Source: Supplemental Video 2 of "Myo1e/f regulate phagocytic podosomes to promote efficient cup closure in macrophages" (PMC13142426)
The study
The authors ask what the membrane-actin linking motors Myo1e and Myo1f do when RAW 264.7 mouse macrophages take up antibody-coated targets through Fc receptors. They compare wild-type cells with CRISPR double-knockout cells lacking both myosins, using soft beads that change shape when force is applied.

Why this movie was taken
It shows a live double-knockout macrophage with one IgG-coated deformable hydrogel bead (about 8.8 µm, about 1 kPa), filmed by lattice light-sheet microscopy under the same conditions as wild-type cells. Three panels show the same event: F-actin and bead (left), bead alone (middle), F-actin alone (right). F-actin is labelled with mEmerald-Lifeact, shown as a magenta-to-white projection (whiter is brighter). The bead is a rendered surface coloured by local curvature, from purple (convex) to orange (indented), scale 0.3 to -0.3 steradians. One volume about every 6.24 s; clock in min:s, 00:00 to 07:35. Scale bar 10 µm.

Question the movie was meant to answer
In a macrophage without Myo1e and Myo1f, how do F-actin organisation, bead shape and the cell's coverage of the bead change over time?

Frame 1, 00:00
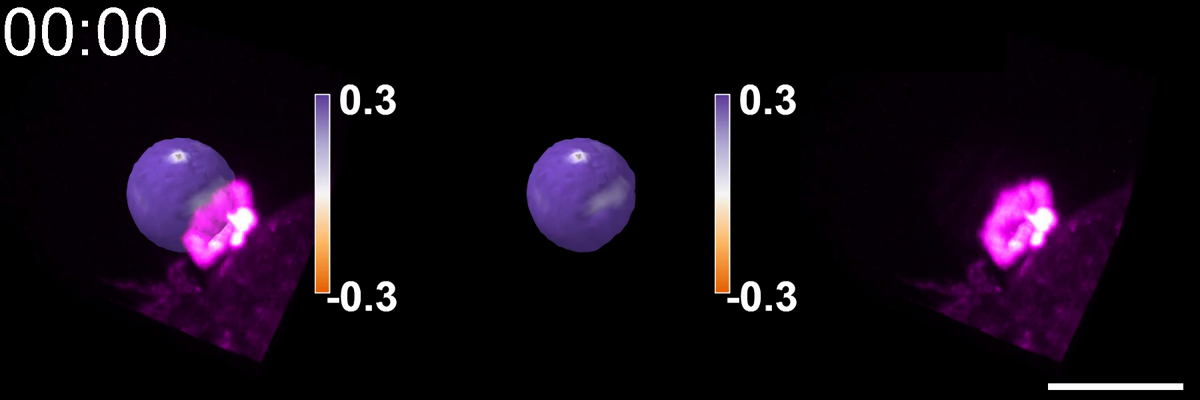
This RAW 264.7 macrophage, lacking both Myo1e and Myo1f, has already engaged the bead and built an early phagocytic cup. In Fc-receptor phagocytosis generally, receptors binding IgG trigger kinase signalling and Arp2/3-driven actin assembly. The polymerising network pushes membrane outward along the target, and as the cup advances, actin usually concentrates at its rim and clears from its base. Class I myosins bind membrane lipids through their tails and actin through their motors, so they can hold the membrane against this network. The experiment asks how actin organisation, squeezing and engulfment proceed without that link; the soft bead reports force as a change in shape.

Here Lifeact shows F-actin strongly concentrated at the contact, far above the faint signal in the rest of the cell, so the network is probably being built or held at the site of engagement. It already forms an oval ring with a dimmer centre, as a cup with a bright rim and thinner base would look when seen obliquely, and it carries a very dense clump on the side toward the cell body. The cup grips only the cell-facing side of the bead, and most of the bead is bare. The bead is still nearly spherical, but a flatter patch beside the cup's leading edge suggests mild local compression. The small spot on the bare surface lies well away from actin and is probably a surface-reconstruction artefact. One knockout cell at one moment cannot assign any of this to myosin loss.

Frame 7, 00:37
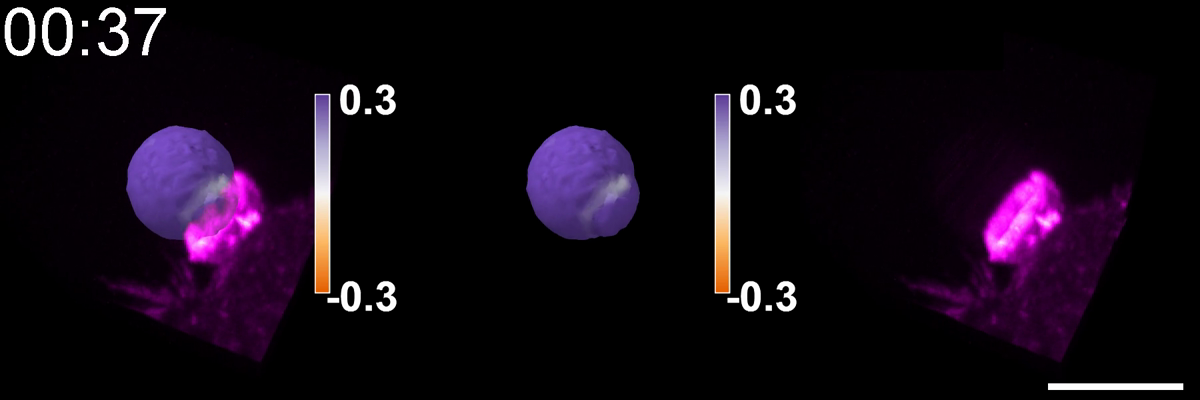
The cup is tightening on the bead rather than climbing it. The flattened patch first shrinks to a small spot, then from about 00:24 lengthens into a shallow band along the cup's leading edge, with the cell-facing end of the bead bulging slightly beyond it. That pattern suggests F-actin is squeezing around the rim, probably through Arp2/3-driven growth against the target, perhaps with myosin II contraction; Lifeact cannot separate these. The band is near flat on the curvature scale, so the indentation is still mild.

Meanwhile the dense clump on the cell-body side fades, and the oval ring narrows into an elongated, more even band with only a thin dim seam inside it. Lifeact signal in the rest of the cell falls by only about a tenth, against about a fifth at the contact and more in the clump, so local disassembly or redistribution is likelier than bleaching alone. Bead coverage has not clearly grown. Thin actin-rich protrusions become more visible at the cell edge away from the cup. The isolated spot on the bare surface vanished by 00:06, supporting an artefact.

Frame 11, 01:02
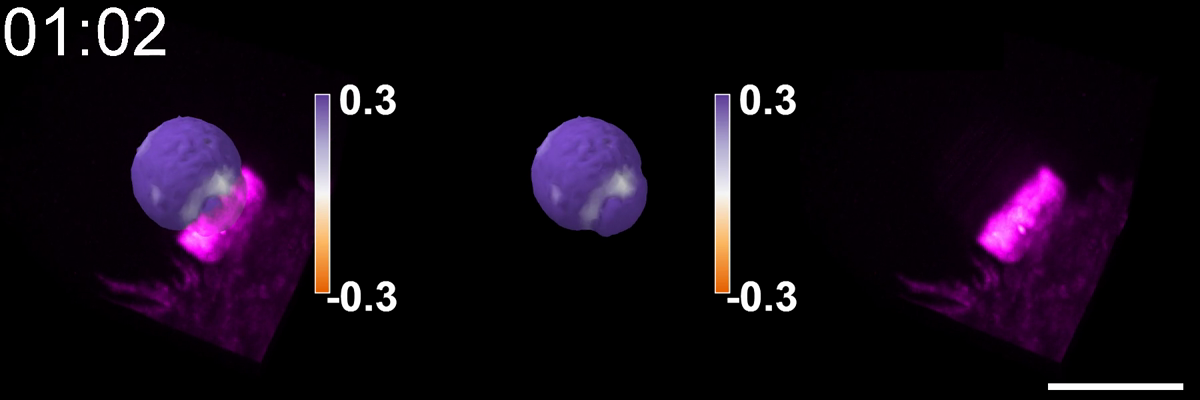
The cup is now constricting the bead without advancing. By 00:49 the flattened patch has grown into a continuous band across the visible face, and by 01:02 it bends around the bead with a notch in the outline, setting off a rounded, convex cell-facing cap. The band follows the leading edge of the F-actin, which supports circumferential squeezing at the rim over broad pushing at the base. The band is still close to flat, so force is sustained but moderate, and most of the bead stays bare.

The Lifeact signal meanwhile packs into a narrower, more uniform belt. The bright knob toward the cell body disappears by 00:49, and the dimmer interior seen at 00:37 fills in. The actin is probably remodelling along the target, with no obvious clearing from the base yet, although a tilted ring in projection could hide a clearing. Pale spots on the bare bead surface at 01:02 lie away from actin and are probably reconstruction noise.

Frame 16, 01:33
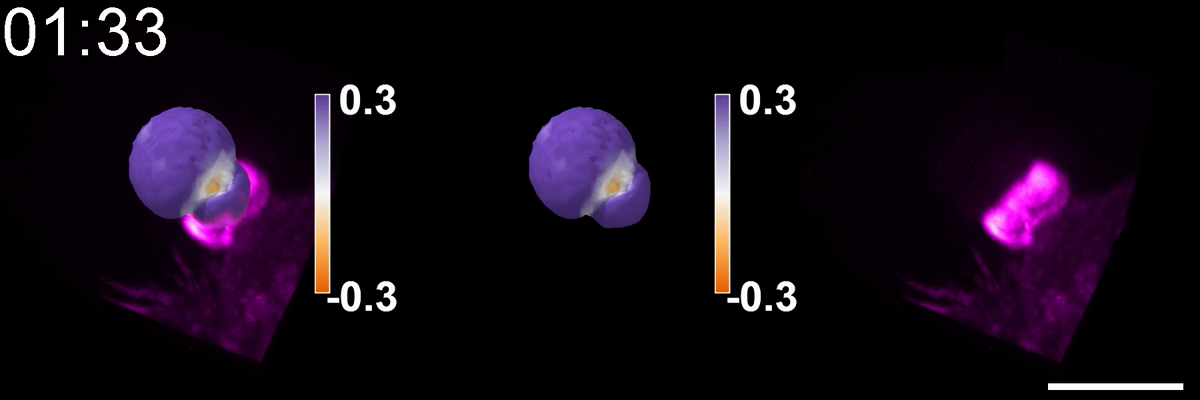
The cell has turned moderate squeezing into a true local indentation of the bead. The pale band at the neck widens and a crease sharpens along it from about 01:14. At 01:33 a patch crosses into negative curvature, leaving a convex lobe held in the cup and a large bare one outside. The outline now notches clearly on both sides of the neck, about 0.4 and 0.6 µm deep, so constriction extends around more of the bead, but the patch is the strongest point. The negative patch appears only in the last frame, so its persistence needs checking.

The F-actin belt also reorganises, from an even band to a two-lobed form with bright ends and a narrowed, dimmer middle, and from 01:14 its cell-facing side dims while the side at the neck stays bright. This could be early clearing over the held lobe, or a tilted ring seen in projection.

The held lobe lengthens from about 2.1 to 3.1 µm, from 15 to 22% of the bead's visible area, while the bare lobe shrinks only slightly. The cell is therefore mainly stretching the bead, with at best a small gain in coverage, and squeezing is outpacing engulfment. Whether myosin loss causes this needs the wild-type comparison.

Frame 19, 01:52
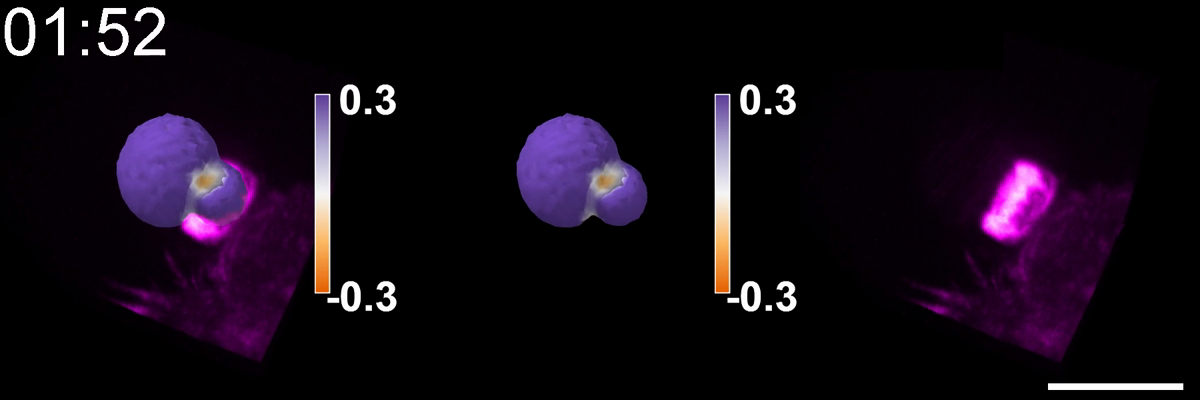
The cell holds its squeeze and narrows the neck while still failing to climb the bead. The negative-curvature patch was not a one-frame artefact: it fades at 01:39 but persists, then strengthens by 01:52. The notches on both sides of the outline deepen to about 0.5 and 0.8 µm and the neck narrows from about 5.5 to 4.8 µm, so constriction acts around much of the bead, though the negative patch itself stays local. The bare lobe swings about 1 µm, mainly toward the thin protrusions, while the held lobe stays nearly in place. Neither lobe changes size much, so the squeeze is not yet driving gel out of the cup; the swing is probably the bead tilting about its neck.

The F-actin pulls into a shorter, more compact belt, and the bright part along the neck becomes more even. On its cell-facing side a dim gap, at less than half the neck's signal, separates this bright part from a thin outline around the base of the held lobe. That fits actin held at the constriction with less at the cup's base, although an obliquely seen ring could look similar. Whether the neck actin reflects local assembly or myosin II contraction remains unresolved.

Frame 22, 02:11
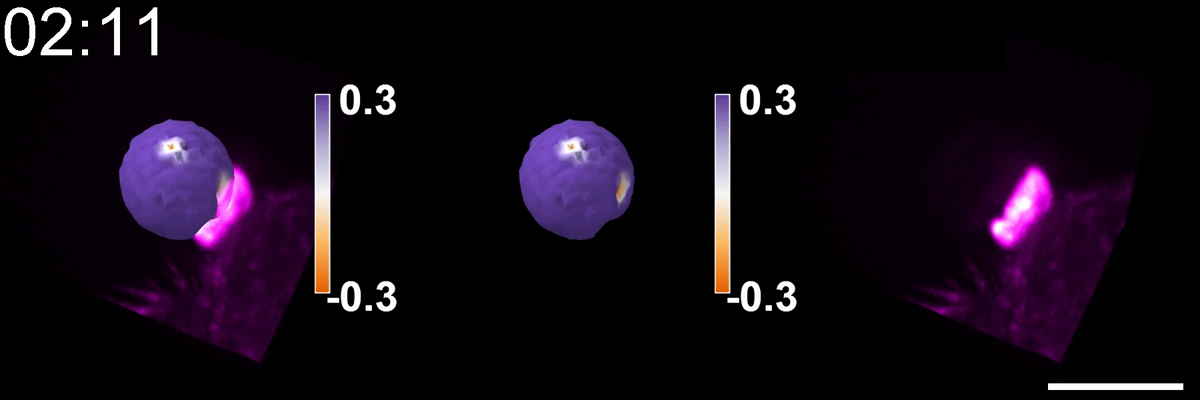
The cell's squeeze fails: after a last tightening, the cup loses the part of the bead it held. At 01:58 the indentation at the neck reaches its strongest negative curvature so far. Then the held lobe shrinks by 02:04 and is gone by 02:11. The bead returns to a nearly full-sized sphere as its bare portion enlarges, which favours elastic gel sliding back out of the cup over the cell biting off a piece. Constricting below the bead's equator tends to push it outward, so the grip probably slipped rather than simply relaxing. Some bead rotation could contribute.

The F-actin collapses from a wide cup into a narrow, still bright bar against the bead. Disassembly is therefore incomplete, and the remaining network probably stays in contact, since a notch and an indented patch persist beside it. The new spot on the bare surface, away from actin, is probably a reconstruction artefact. Coverage has now fallen, but a single knockout cell cannot show that myosin loss caused this.

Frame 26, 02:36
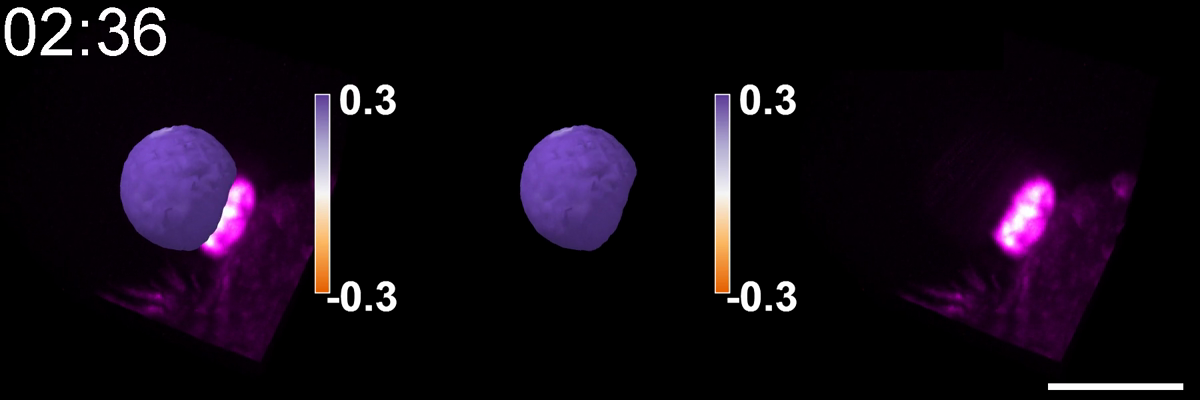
After losing its grip, the macrophage stays attached and now braces against the bead with a broad, flat contact instead of pinching a neck. The notch and its indented patch are nearly gone by 02:17. The cell-facing side of the bead then settles into a flat face that lasts to 02:36, while the bare part stays round and close to full size. That fits a spherical gel pressed or pulled flat over a wide area. The face is seen edge-on, though, so its curvature is hidden, and a poorly reconstructed contact surface could exaggerate it.

F-actin has not continued to collapse: the bar straightens along this face, thickens and brightens into several dense lumps. Continued receptor signalling is probably renewing actin assembly there. The lumps could be podosome-like foci or a folded ring seen from the side. No arms extend along the bead, so coverage stays low. The spot on the bare surface vanished by 02:17, supporting an artefact.

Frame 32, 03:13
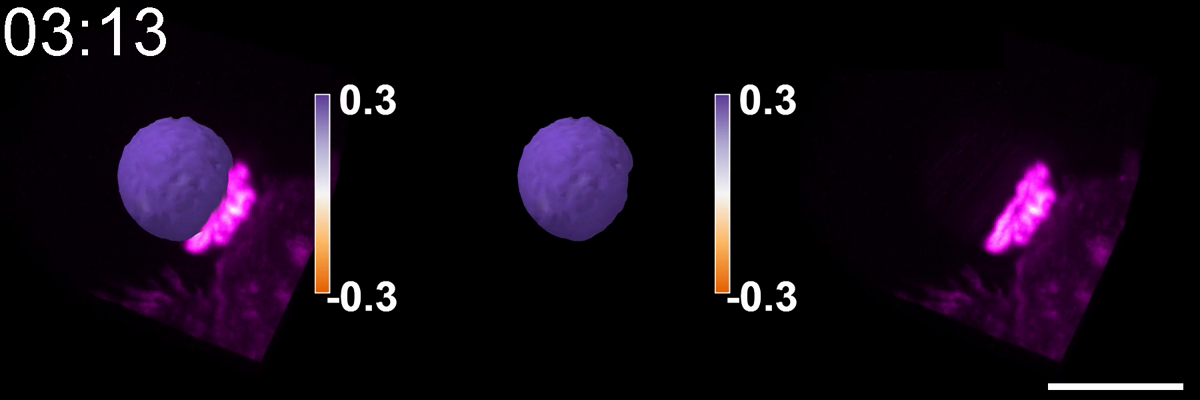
The cell is widening its actin-rich contact with the bead, apparently starting a second attempt at uptake from the flat base left after the slip. From about 02:48 the F-actin bar lengthens steadily, from about 6 to 7.3 µm by 03:13, and it does so at both ends. From 03:00 the growth lies in a thin strip along the bead that extends beyond the lumpier mass behind it, as the rim of a widening cup would look from the side. Receptors meeting fresh IgG at the edge are probably triggering new Arp2/3-driven assembly there, but the bead also shifts about half a micron along the contact, so some of the overlap could come from bead movement.

Behind the strip, the few dense lumps give way to more, smaller foci in a less intensely bright network, while the total Lifeact signal hardly changes. Actin is therefore probably redistributing across the contact more than accumulating. The foci could still be podosome-like structures or folds of a tilted ring.

The bead keeps its flat face through 03:07, then looks rounder with an uneven contact edge at 03:13, a one-frame change that needs checking. No neck re-forms, and most of the bead remains bare. Brief pale patches on the bare surface are probably reconstruction noise.

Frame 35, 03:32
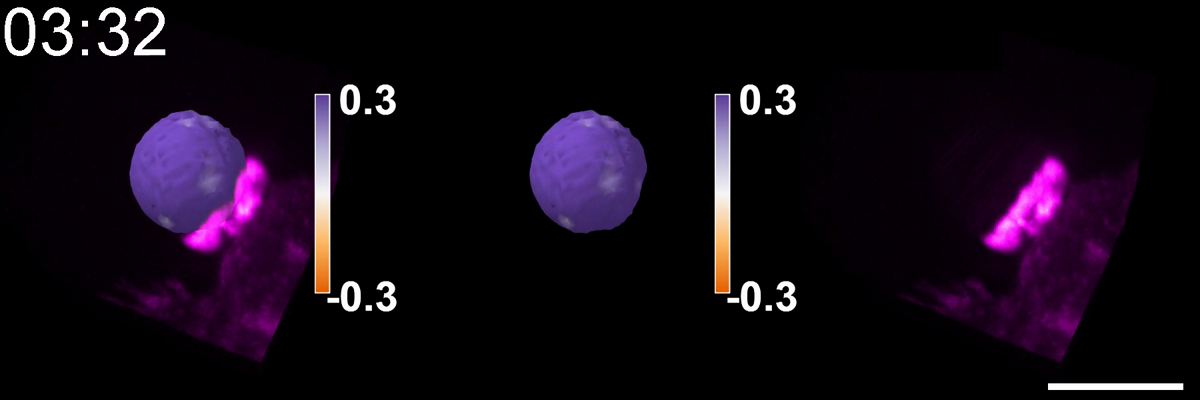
The macrophage is seating the bead into its widened contact, and the flat base is becoming a shallow, concave pocket. The rounder outline first seen at 03:13 holds. By 03:25 the flat face is largely gone, and the bead's convex side overlaps the middle of the F-actin, with bright ends on either side. The gel has therefore probably recovered elastically as broad pressing or pulling eased, although better reconstruction of the contact surface could contribute. The bead also moves about 1 µm along the contact toward the cell-body end and slightly toward the cell, so some of this overlap may be bead movement or rotation rather than membrane advance.

The F-actin keeps lengthening, by about another half micron, now mainly at the end the bead is moving toward. Its many foci blur into fewer, broader masses, with a dim gap between the strip along the bead and the mass behind it by 03:32. This could be early clearing at the base of a new cup, or simply the bead displacing actin. No neck re-forms, and coverage remains low. The pale patch away from the contact at 03:19 vanishes by 03:25, which favours noise; the one nearer the contact at 03:32 needs checking.

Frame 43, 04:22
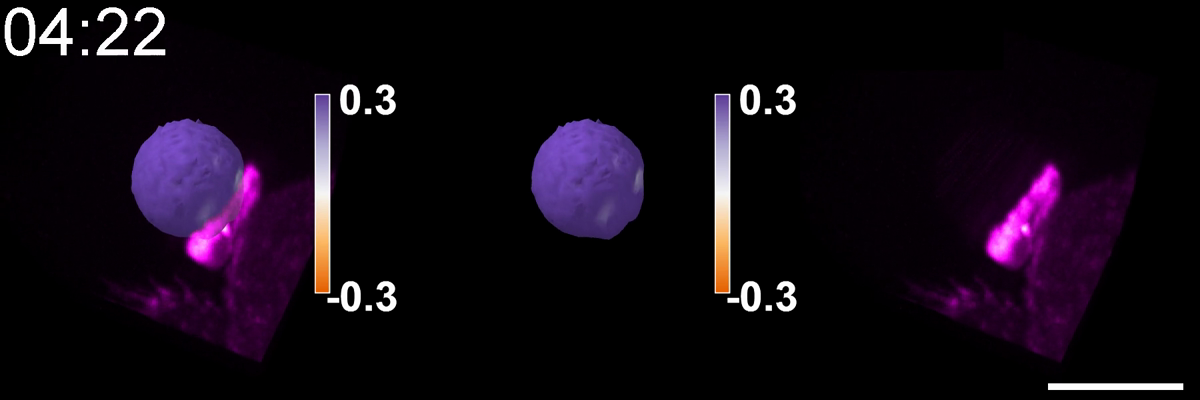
The macrophage has turned its flat contact into a shallow second cup and is starting to squeeze the bead again. From 03:50 the bead's cell-facing end sits within the F-actin, and by 03:57 a small cap shows beyond the band toward the cell. Near-flat patches then recur along the band's edge, and by 04:22 the outline has flattened beside one end of the band, setting off the cap. These patches flicker, so the force is probably mild, well short of the first pinch. Unlike the patch of 03:32, which vanished by 03:38 as noise would, they keep returning beside actin.

The F-actin first merges into a continuous band by 03:50, then thins. By 04:22 it is thick at the end nearer the thin protrusions but narrow and patchy in the half toward the cell body, and its total Lifeact signal has fallen by about a fifth. The network is therefore probably being lost unevenly around the rim as the cup forms, though a tilting ring could contribute. A compact bright focus on the cell-body side persists from 03:44, perhaps a local assembly site or a fold in the ring. The band hardly lengthens and most of the bead stays bare, so grip is returning without clear advance. The strong dimple at 04:03 lasts one frame away from actin, probably an artefact.

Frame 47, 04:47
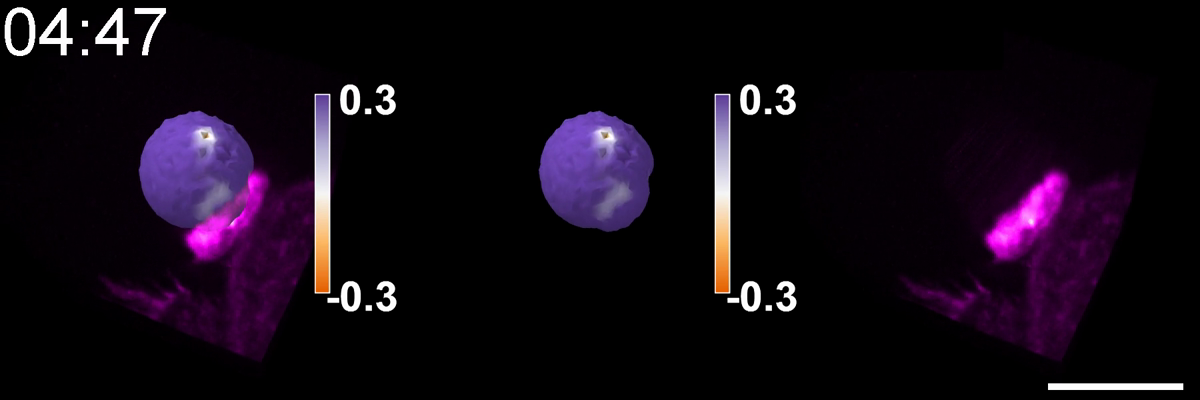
The macrophage eases off briefly, then squeezes the bead again, so the second cup pulses rather than tightening steadily. The near-flat patches beside the actin fade and the bead's outline rounds out by 04:34. A patch then returns along the band's leading edge at 04:40 and widens by 04:47, when a shallow notch beside one end of the band sets off the held cap. This resembles the start of the first pinch, but it is still near flat, so the force remains modest.

The F-actin becomes slightly shorter and more evenly thick, and its middle fills in as the bead deforms. That fits the network compacting around the rim through contraction, new assembly or both; tilt of the ring could contribute. The compact focus persists to 04:40, then merges into a brighter cell-facing edge. Actin does not climb the bead, so the cell again grips below the equator, where squeezing could eject it. The sharp dimple at 04:47, away from actin, is probably an artefact like that at 04:03.

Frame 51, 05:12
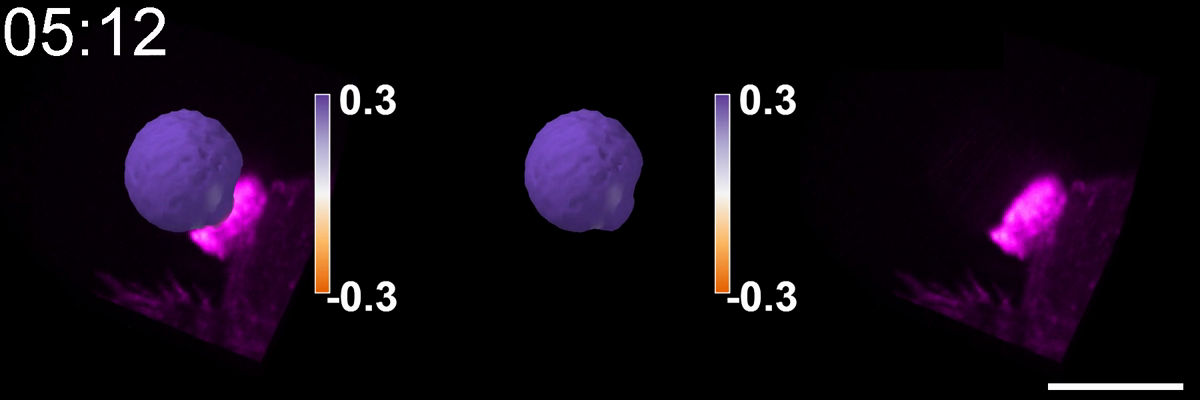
The second cup is losing its hold, and the bead is sliding outward much as in the first failure, though so far more gradually. The squeeze first tightens: by 04:59 a notch sharpens beside the end of the F-actin nearer the cell body, while a near-flat patch continues along the rim. That patch then narrows, shifts toward the cell-facing end and is faint by 05:12, as the bead moves about 1 µm away and the held cap shrinks. The constriction is probably slipping toward the bead's pole, as expected for a grip below the equator, although bead rotation could move the patch too.

The F-actin shortens and thickens into a compact, still bright mass, and its overlap with the near face of the bead is lost by 05:12. The network is therefore probably contracting or piling up behind the bead rather than disassembling. The remaining notch suggests contact persists, but coverage is falling. The dimple of 04:47 vanished by 04:53, confirming it as noise.

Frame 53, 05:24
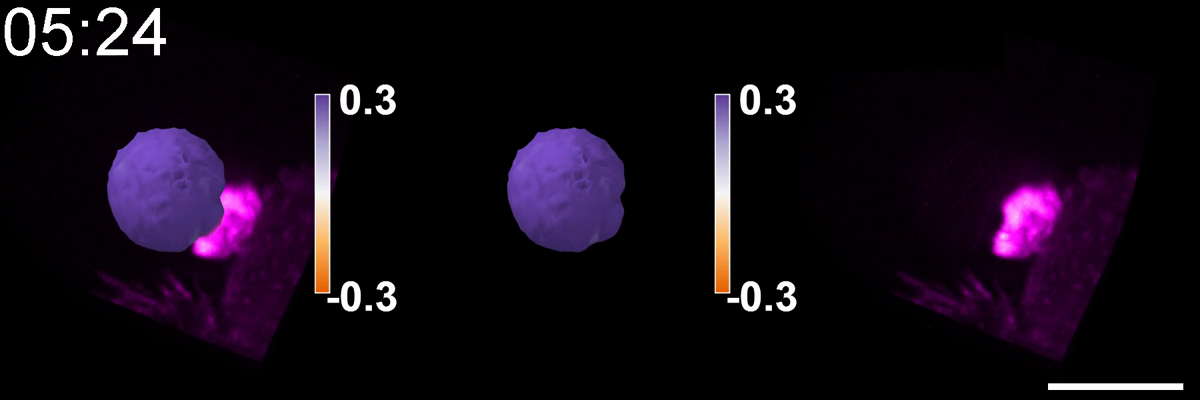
The failing second cup has not let go: the macrophage keeps hold of a small cap while the bead slides or rolls along the contact. The bead moves nearly 2 µm, mainly toward the end nearer the thin protrusions, so the outward ejection suggested at 05:12 did not simply continue. The notch on the cell-body side sharpens by 05:24, and a second persists at the other edge of the cap, so local constriction probably remains. The visible face is otherwise almost wholly convex, which suggests that force across it has eased. The near-flat patch shifts away from the cap at 05:18 and nearly vanishes by 05:24; bead rotation, a moving load or noise could each explain this.

The F-actin stays largely in place and bright while its smooth mass becomes lumpy, with two lobes and a concave bead-facing edge. The network is probably remodelling around the cap rather than disassembling. It sends no arms along the bead, and coverage stays low.

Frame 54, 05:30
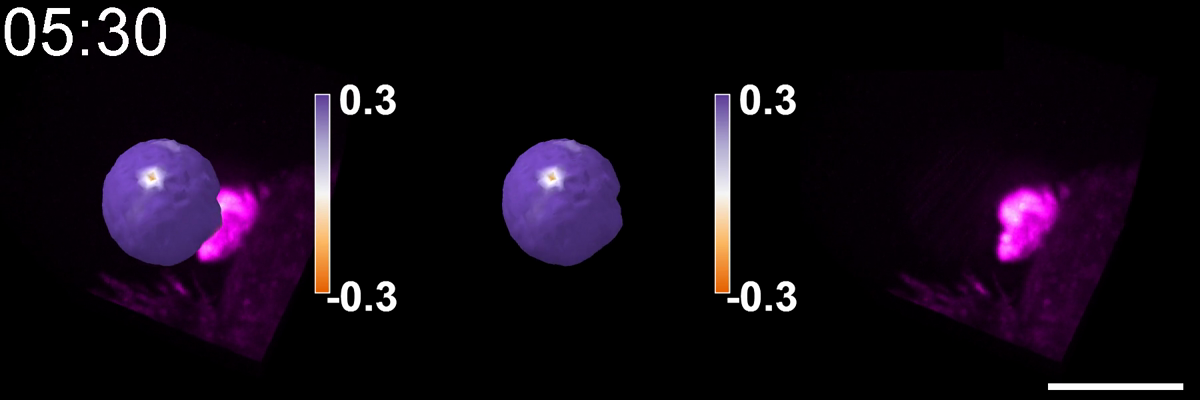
The macrophage's remaining grip is becoming one-sided as the bead keeps sliding or rolling along the contact. In one interval the bead moves nearly 1 µm further toward the end nearer the thin protrusions and slightly away from the cell. The notch on the cell-body side persists, but the one at the other edge of the held cap opens into a nearly straight, slanted face. Constriction there has probably slipped or eased, letting the gel recover, although rotation could also carry that notch out of profile.

F-actin does not follow the bead. It stays in place as a bright, lumpy mass, and its end nearer the protrusions narrows and draws back slightly toward the cell. The network is probably still contracting or remodelling at the contact rather than pushing membrane along the bead, so coverage remains low. The sharp negative-curvature dimple lies on bare surface far from actin and is probably an artefact, like those at 04:03 and 04:47.

